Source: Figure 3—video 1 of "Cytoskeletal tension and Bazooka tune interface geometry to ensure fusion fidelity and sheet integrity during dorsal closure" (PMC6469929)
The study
During dorsal closure, two flanks of the embryonic epidermis, separated by the amnioserosa, meet and fuse at the dorsal midline. The authors film this live and ask how segments on the two sides are matched and how a continuous sheet forms. They use genetic perturbations of myosin and of the polarity protein Bazooka.

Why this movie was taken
It is a perturbation movie. ZipDN, a contraction-defective, dominant-negative non-muscle myosin heavy chain tagged with YFP, is driven by engrailed-Gal4 in the posterior compartment of each segment (the 'stripes'); the compartments between are 'interstripes'. ECadherin GFP marks cell outlines in all compartments. The bright signal in the stripes is presumably the YFP tag; the paper does not say so for this movie. Single greyscale panel, dorsal view, anterior left by the paper's convention; confocal maximum projections. The printed clock runs from 0.0 to 159.6 min. Scale bar 40 µm.

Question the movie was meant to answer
How does dorsal closure proceed, and how do the opposing stripes meet, when myosin function is perturbed in the stripes?

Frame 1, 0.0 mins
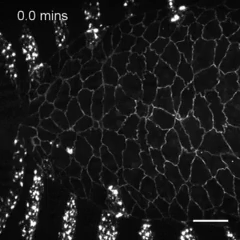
The embryo is in dorsal closure with a wide gap still open: the amnioserosa, a sheet of large, flat cells outlined by ECadherin GFP, fills the space between two flanks of epidermis that taper together at the anterior canthus. Some amnioserosa junctions are taut and others wavy. In other dorsal closure studies this mix reflects pulsed apical contraction, with slack junctions under low tension, but one frame cannot show pulsing.

Normally, amnioserosa cells contract and shrink, an actomyosin cable along the epidermal leading edge helps draw the flanks in and keep the front even, and the canthi zip the sheets together. Filopodia and lamellipodia from leading-edge cells help matching segments find each other across the midline.

Here, engrailed-Gal4 drives ZipDN in posterior-compartment stripes, leaving the interstripes and the amnioserosa without the transgene. The test is whether closure and stripe matching survive when myosin is impaired in alternating blocks of the front. The stripe cells carry bright clumps, presumably YFP-tagged ZipDN gathered into aggregates. A few labelled groups already reach ahead of their neighbours at the amnioserosa border, which could mean the edge has lost local restraint, though no earlier frame shows how they got there. Opposing stripes remain far apart across most of the opening.

Distances here use the stated 40 µm bar. By that bar segments are about 50 µm long, against about 25 µm in the study's actin-labelled control, so absolute distances may be up to twofold too large; ratios and order are unaffected.

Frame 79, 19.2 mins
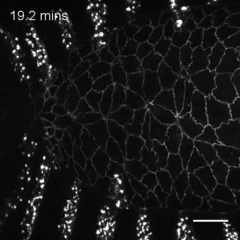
Closure is progressing despite impaired myosin in the stripes: both flanks edge inward, and the anterior canthus advances by roughly 20 µm relative to the midline amnioserosa cells. Amnioserosa cells near the canthus become smaller and crowded, so tissue contraction and zipping probably both contribute. The amnioserosa and interstripes lack ZipDN and can still generate force, which could carry the weakened stripes along.

Within the amnioserosa, a small midline cell narrows until its neighbours' junctions converge on a rosette, clear by about 12–16 min. This is probably apical constriction ahead of ingression, known in normal closure, but its departure from the sheet is not visible here. Other junctions switch between wavy and straight, which now fits the pulsing suggested earlier.

An isolated bright clump near the canthus breaks up and disappears by about 8 min, perhaps a dying labelled cell or material cleared by a haemocyte. The labelled groups ahead of the front largely keep their lead, so the edge remains uneven. Opposing stripes have not met in the open region.

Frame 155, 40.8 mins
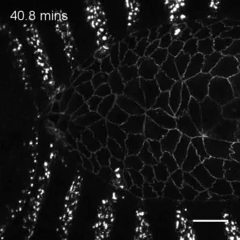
The amnioserosa keeps pulling the opening closed, fastest near the anterior canthus. The opposing second stripes there advance from roughly 100 to 70 µm apart without meeting, while the more open flanks gain only about 10 µm or less. Between these stripes, the small amnioserosa cells crowd into a compact patch whose outlines are no longer resolved. They are probably constricting and being tucked beneath the converging epidermis, though a projection cannot show that depth.

Farther back near the midline, another small amnioserosa cell shrinks until its neighbours' long junctions converge on a rosette by about 30–34 min, again suggesting ingression. Some nearby junctions straighten while others stay wavy, so tension still varies locally.

The stripes advance despite ZipDN, consistent with pulling by transgene-free tissues, although residual myosin could contribute. The precocious labelled groups move forward with the flanks and remain ahead. E-cadherin outlines around some of their clumps suggest intact, adherent cells rather than debris.

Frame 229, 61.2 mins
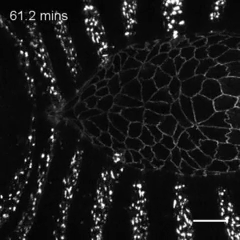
The amnioserosa now draws the flanks together more evenly along the opening. The open part narrows by roughly 45–50 µm, about twice the pace of the previous interval, and peripheral amnioserosa cells become smaller and shorter toward the midline. The midline rosette persists, so its junctions have not fully rearranged.

At the anterior canthus, two hazy clusters flanking the midline merge into one patch by the end, while the opposing second stripes close from about 70 to 40 µm apart, still without meeting. This probably combines zipping with tucking of crowded amnioserosa cells. The amnioserosa border behind the canthus becomes smoother, suggesting higher tension there, although force is not measured.

The precocious labelled groups lose much of their lead. One shortens from roughly 23 to 11 µm into a compact cluster as its stripe catches up. With contractility impaired by ZipDN, passive squeezing between the converging tissues is more likely than active crawling, but residual myosin could contribute. The stripes thus still advance without obviously stalling closure.

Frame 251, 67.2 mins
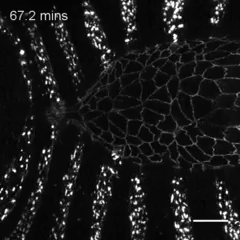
The two flanks keep converging at roughly the recent pace. The open amnioserosa narrows by about 13–15 µm in 6 minutes, with both borders moving inward. Around the anterior canthus, the second stripes close from about 45 to 30 µm apart and the third from about 90 to 70 µm, still without touching. The anteriormost amnioserosa outlines retreat behind the hazy patch, consistent with continued zipping and tucking.

At one flank, a small peripheral amnioserosa cell flattens parallel to the epidermal border, probably compressed as the flank advances and perhaps starting to be tucked under it.

The midline rosette holds until about 66 min, then its posterior junctions and nearby outlines fade together. Such a local, abrupt loss fits the sheet dipping out of the imaged depth better than E-cadherin loss or junction remodelling, so ingression here remains unproven.

The compact precocious group still leads its stripe, but the labelled cells behind it move up, so the pair is nearly continuous. Stripes with impaired myosin are therefore still advancing, plausibly carried by unperturbed neighbours.

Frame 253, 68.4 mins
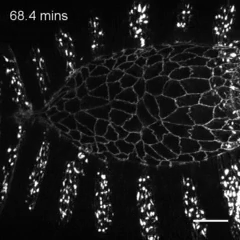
No abrupt biological change is evident over 1.2 minutes; the imaged region moved about 40 µm posteriorly and was probably refocused. The amnioserosa outlines that had faded behind the midline rosette are sharp again, with the rosette's radiating junctions still in place. E-cadherin was therefore not lost there, which supports the depth explanation; the rosette remains unresolved.

The newly visible posterior amnioserosa cells are small and crowded, suggesting that tissue is also being gathered toward a posterior canthus, though the canthus itself is out of view. Bright clumps overlap these outlines. They could belong to labelled epidermis or deeper cells projected onto the sheet, so they do not show that the amnioserosa expresses ZipDN. Beside it, flank cells extend thin, parallel outlines toward the border, consistent with dorsoventral stretching.

Opposing second stripes remain apart, roughly 25 µm. The opening appears several micrometres narrower, but the reset view makes that step unreliable as evidence of faster closure.

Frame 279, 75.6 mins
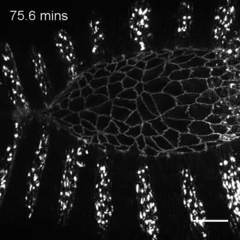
The amnioserosa is now narrowing mainly across the embryo. Mid-opening, it loses roughly 14–17 µm in 7 minutes, close to the recent pace, and both borders move about equally toward the midline rosette. The anterior canthus advances at most a few micrometres relative to that rosette. This favours contraction of the amnioserosa, perhaps with help from the flanks, over zipping as the main contributor here.

Peripheral amnioserosa cells flatten further along the border. Near one flank, several small cells crowd and their junctions converge into a star, probably through apical constriction, although ingression is not visible. The midline rosette remains unresolved.

In the open region, ZipDN stripe tips advance about as far as the adjacent border, so the weakened cells keep pace with the front. The stripe behind the compact precocious group draws level with it, erasing its lead. Opposing second stripes close from about 25 to 20 µm and third stripes from about 60 to 50 µm, still without meeting.

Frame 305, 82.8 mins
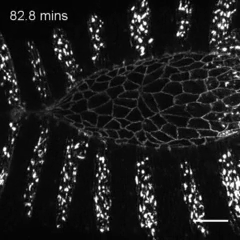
The amnioserosa keeps shortening across the embryo, losing about 14–16 µm mid-opening in 7 minutes. Both borders again move inward by similar amounts, so contraction is still driving closure at a steady pace. Near one flank, the star of crowded amnioserosa cells flattens against the border and is no longer distinct, probably through constriction and tucking under the epidermis, though any loss from the sheet is hidden. The midline rosette persists.

Zipping adds a smaller contribution, as the canthus advances roughly 5 µm toward that rosette. The hazy patch moves anteriorly, and a thin midline line now spans the longer stretch between patch and canthus, probably the new epidermal seam.

ZipDN stripe tips in the open region keep pace with their border, and the formerly precocious group simply travels with its stripe. Third stripes close from about 50 to 40 µm, while labelled second stripes stay roughly 20 µm apart. Because clumps need not reach the leading membrane, that gap may overstate the distance between opposing cells.

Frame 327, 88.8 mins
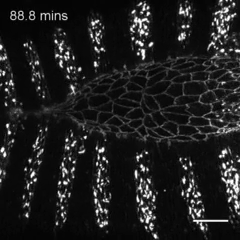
The amnioserosa goes on contracting across the embryo while zipping becomes more prominent. The mid-opening loses roughly 11–15 µm in 6 minutes, close to the recent pace. At the anterior canthus, narrow amnioserosa cells gather into a tight bundle whose separate outlines are lost, and the resolved sheet retreats roughly 8–10 µm toward the persistent midline rosette. These cells are probably being squeezed and tucked under the joining epidermis. Along one flank, a small peripheral amnioserosa cell narrows until its junctions nearly converge, again suggesting constriction at the border.

The fourth stripes, just behind the canthus, now close fastest, from about 60 to 45 µm. Their tips reach almost to the amnioserosa border, and the main stripe has moved up past much of the formerly precocious group. Third stripes, already level with the canthus, gain only a few micrometres, and second stripes barely change. Convergence thus passes from segment to segment behind the zipping front despite ZipDN, although labelled opposing tips have not visibly met.

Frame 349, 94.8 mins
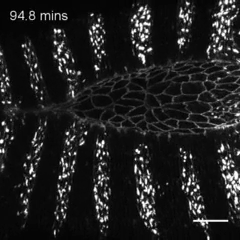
The amnioserosa keeps contracting across the embryo at about the same pace. It loses roughly 10–15 µm of width in 6 minutes, with both borders converging on the midline once a slight shift of the whole embryo is discounted. Its peripheral cells flatten further along the border. Zipping adds less than before: the canthus gains only a few micrometres on the rosette, while the hazy patch slides anteriorly and the presumed seam behind it lengthens.

Convergence remains strongest around the canthus. Third stripes close from about 35 to 20 µm and fourth from about 45 to 30 µm, whereas second stripes barely change. The third stripes' renewed approach suggests that convergence spreads across adjacent segments rather than passing strictly from one to the next. ZipDN stripes in the open region still travel with their border.

Junctions just behind the rosette blur again, as they did around 66 min. This probably reflects the sheet bending in depth, so ingression remains unproven. No labelled opposing tips visibly meet.

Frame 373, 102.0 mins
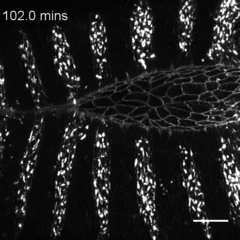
The opposing fourth stripes now come nearly face to face at the anterior canthus, about 12 µm apart after closing from about 30 µm. On one flank the stripe narrows to a short column of clumps reaching the midline. On the other it stays broad, with a few labelled cells trailing posteriorly. The two tips nonetheless point at each other, so register survives impaired myosin here. Contact or matching cannot be judged without seeing the membranes. Third stripes close more slowly, to about 12 µm, while fifth stripes gain about 20 µm from farther out.

The amnioserosa still supplies steady pull, losing about 11 µm of mid-opening width in 7 minutes. Its cells flatten further, and the narrow bundle at the canthus thins into a straighter midline band, probably as crowded cells are tucked under. The canthus gains only a few micrometres on the rosette, so transverse convergence dominates. The blurred junctions behind the rosette are sharp again, supporting movement in depth rather than completed ingression.

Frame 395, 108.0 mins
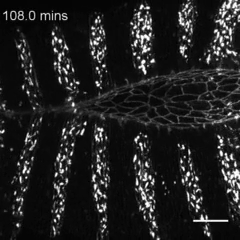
The amnioserosa keeps contracting across the embryo while zipping picks up again at the anterior canthus. Mid-opening width falls by about 10 µm in 6 minutes, close to the recent pace, with both borders moving inward. The resolved amnioserosa outlines also retreat roughly 10 µm toward the persistent midline rosette. The frontmost cells narrow and their outlines merge with the dim seam, consistent with crowding and tucking under the joining flanks.

At the seam, the fourth stripes' leading clumps close from about 12 to 6 µm and point almost directly at each other, strengthening the case that register survives ZipDN here. Epidermal contact is plausible, but the membranes are not resolved. One flank still has labelled cells trailing posteriorly, so the match is uneven. Third stripes close only slightly.

Convergence is now strongest at the fifth stripes, just behind the canthus, whose main clumps approach from about 65 to 50 µm. The sixth close by about 10 µm, keeping pace with their border.

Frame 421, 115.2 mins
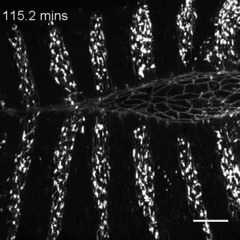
The anterior canthus now zips faster while the amnioserosa keeps contracting across the embryo. The resolved sheet retreats by roughly 12 µm toward the persistent midline rosette, and its frontmost cells narrow into the dim seam, probably crowded and tucked under the joining flanks. Mid-opening width still falls by about 10 µm in 7 minutes, with both borders moving inward, so zipping adds to a steady transverse pull.

The canthus has reached the fifth stripes. Small clumps ahead of their main bodies close from about 26 to 12 µm and lie nearly opposite each other across the seam, while the main bodies close by only about 5 µm. Register therefore appears to hold at this pair too, though contact is not resolved. Sixth and seventh stripes each close by about 12 µm, carried with their borders despite ZipDN.

The fourth stripes' leading clumps remain about 6 µm apart. The third stripes shift anteriorly from them, lengthening the seam between; this may be stretching of the joined epidermis.

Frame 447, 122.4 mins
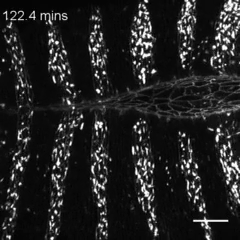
The amnioserosa keeps pulling across the embryo as the anterior canthus zips on. Mid-opening width falls by another 10 µm or so in 7 minutes, with both borders moving inward, while cells at the front narrow into the seam and their outlines become hard to separate. Near one border, a small polygonal amnioserosa cell loses its distinct outline by about 119 min, probably flattened and starting to be tucked under the flank.

Posterior to the midline rosette, junctions break into short, bright segments from about 118 min. Folding or dipping of the crowded sheet is likely, although E-cadherin clustering or endocytosis could look similar.

Convergence is now strongest at the sixth stripes, just behind the canthus: their tips close from about 57 to 42 µm and remain nearly opposite. The seventh gain about 12 µm. The fifth stripes' leading clumps also approach, while the fourth hardly change. Farther anteriorly, faint labelled outlines of the third stripes now run across the midline nearly without a gap, and the seam signal within the stripe has weakened. This pair has probably joined, the first to do so in view. ZipDN stripes therefore keep register and appear able to join, though fusion of the more posterior pairs remains unresolved.

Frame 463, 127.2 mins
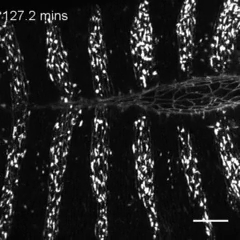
The amnioserosa and the anterior zip now act together most strongly at the sixth stripes. Here the opening narrows from about 24 to 14 µm, and the frontmost amnioserosa cells squeeze into a tight bundle running into the seam, probably crowding before they are tucked under. Farther back, mid-opening width falls by only about 5–6 µm in 5 minutes, slightly slower than before. Both borders contribute once a small whole-embryo shift is discounted.

The sixth stripes' tips close from about 42 to 34 µm and stay directly opposite. The seventh close by about 9 µm, so cells expressing ZipDN still keep pace and register, probably helped by neighbouring interstripes and the amnioserosa. The fifth stripes' main clumps barely move, and fusion there remains unresolved.

Posterior to the persistent rosette, the fragmented junctions look more continuous again, which favours folding or a change in depth over lasting E-cadherin loss. The third stripes drift anteriorly again, consistent with stretching along the joined midline.

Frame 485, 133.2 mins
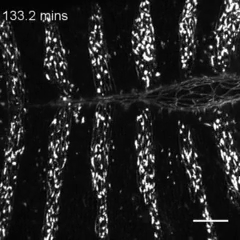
The zip and the remaining amnioserosa bring the sixth stripes nearly to the seam. Their tips close from about 34 to 24 µm and stay opposite, while the point where the amnioserosa opens out behind the canthus moves back by roughly 8–10 µm. The frontmost amnioserosa cells now form a dense strand between these stripes, probably being tucked away. Farther back, mid-opening width falls by only about 5 µm in 6 minutes, so the recent slower pace continues. Peripheral cells there pack into closely layered outlines along the borders. The seventh stripes gain just a few micrometres.

The fifth stripes' main clumps now close by about 6 µm, mostly from one flank, so tissue beside the seam is still being drawn in after the zip has passed. The third stripes drift anteriorly while the sixth move slightly posteriorly, again suggesting midline stretching. A few labelled cells trailing one fourth stripe separate further from it. Followed back, they come from the precocious group and the cells just behind it, which already sat at the stripe's posterior side. Their offset therefore predates the zip, and alignment is good between stripes but imperfect for these cells.

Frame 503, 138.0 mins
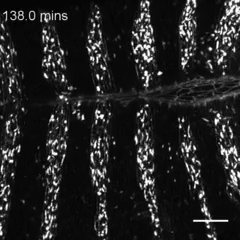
The amnioserosa is collapsing faster again around the seventh stripes. Its open width there falls from roughly 38 to 30 µm in 5 minutes, and its remaining cells flatten into long, closely packed layers. The zip follows: the resolved cells retreat by about 10–15 µm, leaving a dense strand where separate outlines are lost, probably crowded cells being tucked away. Most of the narrowing comes from one flank, whose border and ZipDN tips move inward while the opposite border hardly shifts. The already joined seam also moves toward that opposite flank, so some of this asymmetry may be the embryo rolling rather than unequal pull.

The seventh stripes' tips close by about 7 µm after their pause. The sixth gain only a few micrometres and still face each other across the strand, so register holds while fusion remains unresolved. The third and fourth stripes drift anteriorly by about 3 µm while the sixth stay put, further supporting stretching along the midline.

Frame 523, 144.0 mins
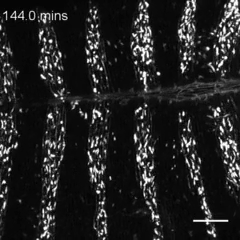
The amnioserosa keeps collapsing around the seventh stripes, where its width falls from about 30 to 20 µm in 6 minutes. Both borders now move inward by similar amounts. The one-sided narrowing of the previous interval has not persisted, which fits rolling or a transient imbalance better than a lasting difference in pull. The remaining amnioserosa cells flatten into nearly parallel layers. A few cross-junctions still mark separate cells, so much of the sheet here has yet to be crowded into the strand.

The seventh stripes' tips close from about 53 to 44 µm and the eighth by roughly 8 µm, so ZipDN cells still travel with their flanks. The sixth gain about 4 µm, and one flank's narrow column of clumps now reaches the strand. At the fourth stripes, labelled clumps from the two flanks lie almost together at the seam, making contact likelier, though membranes remain unresolved. The third to fifth stripes drift anteriorly while the sixth hardly move, continuing the midline stretching.

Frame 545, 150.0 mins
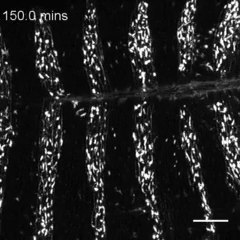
The amnioserosa is now collapsing into the seam between the seventh stripes. Its width there falls from about 17 to 14 µm in 6 minutes, slower than in the previous interval. The cross-junctions that had marked separate cells are mostly lost, leaving long, nearly parallel strands, and the region of resolvable outlines retreats posteriorly by roughly 15 µm. The last cells are probably being squeezed and tucked under the joining flanks, although dipping out of focus could add to this loss.

The seventh stripes' tips gain only about 3 µm, mostly from one flank; the eighth gain about 5 µm and the sixth a few, all still opposite their partners despite ZipDN. The anterior drift is graded, from about 5 µm at the third stripes to almost none at the seventh. The fourth stripes drift by nearly as much, 2–5 µm, well away from the seam, so the flanks as a whole are lengthening or sliding forward, not only the midline.

At one eighth stripe tip, splayed labelled outlines draw into a compact ring, perhaps a cell rounding up as the border advances. Fusion remains unresolved.

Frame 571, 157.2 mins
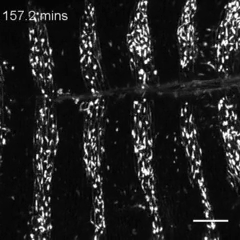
The seam keeps forming while the joined epidermis lengthens along the body axis, most strongly at the midline. Anterior drift at the seam is about 8–10 µm at the fourth stripes, a few micrometres at the fifth and almost nil at the seventh, while the eighth shift slightly posteriorly. Away from the seam the fourth stripes drift about 5–7 µm.

The isolated labelled cells beside the fourth stripes hold their place while these stripes move away, and one hollow-outlined cell now abuts the fifth stripe. A clump from the opposite fourth stripe also separates at the seam. Uniform interstripe stretch would have drawn these cells forward too. Stretch limited to the tissue in front of them, or movement past their neighbours, fits better.

At the fourth stripes, labelled clumps form a nearly continuous column across the seam. The tapered tip lies closer to the middle of the broader opposing stripe, so register is good although the widths differ. Fusion is likely here but still unproven.

The tissue between the seventh stripes narrows more slowly, by only 2–3 µm, and their tips barely close. The eighth close by roughly 5 µm. Cells at one eighth tip spread out again, weakening my earlier suggestion of cell rounding. ZipDN has thus not prevented segment alignment here. Parallel E-cadherin ridges persist at the midline, but the study's control keeps a comparable double ridge beside its seam after the stripes have met, so they need not be open amnioserosa.

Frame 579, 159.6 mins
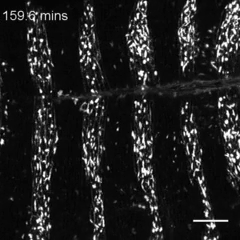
Little changes in these last 2.4 minutes. The midline band between the seventh stripes keeps its width to within about a micrometre, as a few parallel E-cadherin strands. Relative to segment length it is no wider than the band left beside the seam in the study's control after its stripes have met. It may therefore be residual tissue at a nearly sealed seam rather than a stalled opening. The seventh stripes' clumps are still about 40 µm apart, but faint stripe outlines reach closer to the band, so the clumps do not mark the front.

The labelled outlines at one seventh tip lengthen into a V pointing at the seam, bringing labelled material about 5 µm closer to its partner. This probably reflects cells elongating or aggregates shifting inside them, since the rest of the stripe hardly moves. The eighth stripes close by 3–4 µm, still opposite.

The joined epidermis keeps stretching: the fourth stripes drift anteriorly by about 3 µm, while the isolated cells behind them and the sixth stripes stay put.

Overall, flanks with ZipDN in their stripes converge and align segment by segment, plausibly carried by the amnioserosa and interstripes. Individual cell matching is less regular, and fusion cannot be judged where seam membranes are unresolved.

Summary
Dorsal closure combines contraction of the amnioserosa with zipping of the epidermal flanks at the canthi. Here engrailed-Gal4 impaired myosin in the stripes, leaving the amnioserosa and interstripes without the transgene to pull.

Up to about 60 min, amnioserosa cells shrank, with junctions switching between wavy and straight; the second stripes closed from about 100 µm apart at 19 min to 40 µm at 61 min. Uneven labelled groups ahead of the front lost most of their lead. From 68 to 122 min, both borders moved inward steadily while peripheral amnioserosa cells flattened. Mid-opening width fell from roughly 140 µm at 68.4 min to 65–80 µm at 102 min, depending on where it is read.

Zipping strengthened after about 108 min, and convergence passed back from the fourth to the seventh stripes. Crowded amnioserosa cells narrowed into a strand, probably tucked beneath the joining flanks. After about 150 min the midline band stopped narrowing while the joined epidermis lengthened along the body axis. The final band is no wider, relative to segment length, than the one left beside the sealed seam in the study's control, so it need not be open amnioserosa.

Distances use the stated 40 µm bar and may be up to twofold too large, since segments measure about 50 µm here and 25 µm in the control.

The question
The movie answers this partly. Closure proceeds despite ZipDN: stripes advance with the front, and opposing stripes meet in sequence from anterior to posterior. Third-stripe outlines run across the midline by about 122 min. Fourth stripes come tip to tip at 102.0 min, sixth stripes face each other at 133.2 min, and by 159.6 min the fourth, and nearly the fifth, form continuous columns across the seam. Segment register therefore holds, although stripe widths differ and a few labelled cells lie outside their stripe.

In segment lengths, the opening narrows at about 0.03 per minute, much as in the actin-labelled control, so no delay is evident from one embryo of each. Control stripes meet as broad fronts flush with the border, whereas here clumps lag behind the border or taper. Because clumps mark aggregates rather than whole cells, this does not prove a misshapen front. Neighbouring tissues plausibly carry the weakened stripes; in other work closure completes when myosin is compromised in either the purse strings or the amnioserosa, but not both (PMC6027880). Residual myosin could also contribute. Fusion is unproven where seam membranes are unresolved.

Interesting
1. Joined segments drift apart. From 133 to 159.6 min the fourth-to-fifth interval lengthens by about 23 µm at the seam but only 6–8 µm farther out, so both the midline and the flanks lengthen. Stripes also spread outward in the control, so ZipDN is probably not the cause; head involution or release of crowding at the canthus are guesses. Confidence is moderate. Tracking unlabelled cells and cutting across the seam, in both genotypes, would test this.

2. Labelled cells end up between the fourth and fifth stripes, one abutting the fifth (133.2–159.6 min). Some trace back to the precocious group, already at the stripe's posterior side at the start, and they hold position as the fourth stripe moves away. They may have been misplaced early, or low myosin may weaken the boundary. Another possibility is mixer cells, anterior-compartment cells that normally switch on Engrailed and enter the posterior compartment (PMC2882433), that failed to enter. The separation is clear; the cause is not. Membrane and Patched markers, with a neutral transgene as control, would distinguish these.

3. A midline amnioserosa rosette forms by about 34 min and persists beyond 120 min. Rosettes are one known geometry of amnioserosa delamination (PMC12402285), but depth is hidden here and neighbours failed to exchange junctions afterward. Confidence is low to moderate. Z-stacks with a nuclear marker would show ingression, and junction ablation would test local tension.

